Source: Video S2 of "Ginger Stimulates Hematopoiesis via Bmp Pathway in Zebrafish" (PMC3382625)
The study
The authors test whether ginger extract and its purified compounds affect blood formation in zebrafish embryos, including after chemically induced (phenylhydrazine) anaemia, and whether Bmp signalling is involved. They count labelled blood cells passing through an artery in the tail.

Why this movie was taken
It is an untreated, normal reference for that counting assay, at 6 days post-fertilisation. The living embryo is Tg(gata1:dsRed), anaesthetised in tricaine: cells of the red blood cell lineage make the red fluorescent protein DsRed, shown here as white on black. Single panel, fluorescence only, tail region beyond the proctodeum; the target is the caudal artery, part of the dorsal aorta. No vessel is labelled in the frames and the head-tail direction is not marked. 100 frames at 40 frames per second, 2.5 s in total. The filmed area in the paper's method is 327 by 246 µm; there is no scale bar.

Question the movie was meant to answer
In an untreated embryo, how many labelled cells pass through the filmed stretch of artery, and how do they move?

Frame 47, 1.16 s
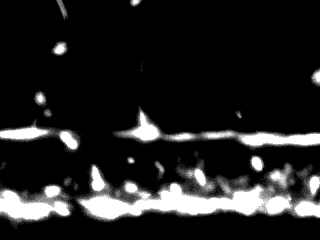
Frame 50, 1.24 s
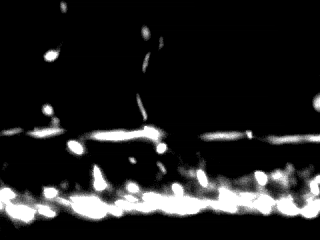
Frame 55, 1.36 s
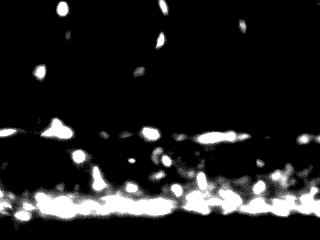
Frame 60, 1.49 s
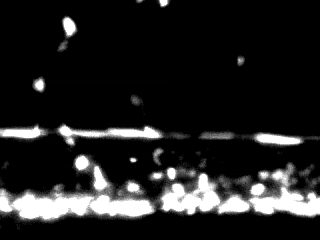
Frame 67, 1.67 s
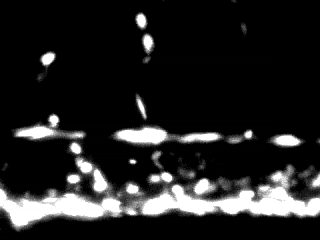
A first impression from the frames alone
A dim anchored body changes shape in place as cells pass it. The notes treat the hook as a lodged remnant. Across frames its shape changes without it leaving: short rod (to 1.06 s), hook (1.14-1.26 s), C-shape with a bright descending cell beside its concave side (1.34-1.36 s), crescent, blob with a tail (1.64-2.15 s), then a rounded dim blob with the tail lost (2.35-2.50 s). Several changes coincide with a descending cell passing (1.34, 1.74-1.77, 2.15-2.27 s). Changes over about 0.1 s are too fast for crawling, so passive bending is more likely. It may be a soft trapped cell sharing the lumen, a macrophage or endothelial cell holding DsRed debris, or an anchored fragment. A body that passing erythrocytes reshape would report mechanical contact at the plexus entrance.

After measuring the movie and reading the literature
The "anchored" hook is two cells in turn
What looked like one stuck body changing shape in a fish larva's tail is at least two labelled bodies, probably blood cells, that linger one after the other on the same curved path while at least seven other labelled objects pass down the lane beside it.

The first reader proposed that one dim, anchored body below the caudal artery is reshaped by passing red cells. What cannot be shown comes first. A test for larger outline changes while passers are alongside gave no support and was too weak to exclude coupling. No vessel-wall or macrophage label and no z-stack exist, so the channel, any pillar and the cell type are inferred. The behaviour was seen at one of three junctions in this movie and in none of five others, two of which are largely untestable.

The shapes are real, but the single body is not. Unrolling the curved route into a kymograph and viewing all 100 frames shows two bodies. The first drops from the artery at frame 1, hooks at the bend, straightens into a rod and slows from about 45 to 5 um/s. A faint speck from the neighbouring lane then meets its tip in projection, which accounts for at least part of the hook's new tail. At frames 51-53 it shoots downward as a second dim body arrives beside a bright cell, with a dark gap between leaver and newcomer. The newcomer takes up the same curve: the C-shape at 1.34 s. This is one replacement in one opportunity, and it meets the reader's own refutation condition, though on one track rather than at visibly different depths.

Both bodies follow the path within about 2 px, so their shape probably reports the channel. A nearby stationary speck keeps its area within 6%, so drift and focus do not explain it. At least seven other objects take the right lane without lingering at the hook site.

A smaller claim stays open. The second body's rear shifts and its lower part fades around the passage of two cells at frames 84-92, but an earlier passer left almost no lasting change and its front creeps without any passer. That is one of two episodes. The lost part may be a second queued cell: intensity falls about 35-40% at three thresholds and the head does not brighten, but clipping and bright neighbours prevent a count.

The source paper counts cells in the artery; its count figures (5, 6, S7, S8) and the text passages read do not describe this. Red cells bending and hanging on pillars in this plexus, then flowing on, are already described (PMC5054008). What is left is one exchange without visible contact at frames 50-54, consistent with known pressure coupling (PMC5747476), with its cause untested.

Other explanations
1. One anchored soft body or fragment for the whole sequence (original claim): under 3%. Body 1 enters, creeps and leaves. Weaker form, that body 2 alone is moved by passers: about 30%. For: a lasting shift after episode 2. Against: none after episode 1, creep without passers, and no support from the occupancy test.

2. Macrophage or endothelial cell holding DsRed debris: about 3%. Against: entry from the artery, about 200 um/s exit along the flow route. No marker to test it.

3. Thrombocyte or other dim gata1-lineage cell: about 10%. Both bodies are dim, which fits; so do focus and squeezing. Untestable with one label.

4. Body 2 is two queued cells, the lower leaving at frames 90-94: about 35%. For: intensity falls about 35-40% at three thresholds to near body 1's value and the head peak does not brighten. Against: it enters as one crescent; bright neighbours, focus and clipped pixels could also cause the loss.

5. Display or compression artefact: under 2% (speck control).

6. Body 1 released by a pressure change when the next pair arrived, rather than by touch: about 50%, 1 event. For: a 4-5 px gap at frame 51. Against: projection, dim edges and 25 ms sampling cannot exclude contact, and the timing could be chance.

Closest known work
Nearest: PMC5054008 (opened, passages). Two cases of individual red cells in the zebrafish caudal vein plexus at 32 hpf; in one, the cell bends and hangs on vascular pillars, then flows away and regains its shape. Same: tissue and passive bending. Differs: 32 hpf rather than 6 dpf, and no successive occupancy of one path in the passages read. Left as new: only one apparent exchange of two bodies at one site, which is too little to claim.

PMC13351919 (opened, first 12,000 characters): red cells linger at bifurcations in vivo in hamster. Same dwell; different animal and site.

PMC5747476 (opened, passages): zebrafish red cells fit tightly in trunk vessels (both about 6 um) and exert pressure feedback on other cells. Same principle; different vessels.

PMC10706262 (opened, passages): pillars and meshes in this plexus; anatomy, not cell behaviour.

PMC11480766 (abstract only): lingering in a microfluidic bifurcation.

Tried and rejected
Drift or focus as the cause: the stationary speck is stable.

Passer-coupling test: came out without support, and the occupancy score was too permissive to count as a firm negative.

Gap: nearest distances at thresholds 20 and 40 used; the dark-length figures at 20-80 include all dark arc and were not used alone.

Speed fit to body 1 over frames 36-50: rejected, because the arriving cell entered the edge window and gave a spurious negative value; a check edges used.

Lead-edge values at frames 68-69 (another cell) and head sums at frames 84-92 (passers): rejected.

Hook-lane occupancy at arc 18 (42 frames from frame 50): not used, because passers cross that point.

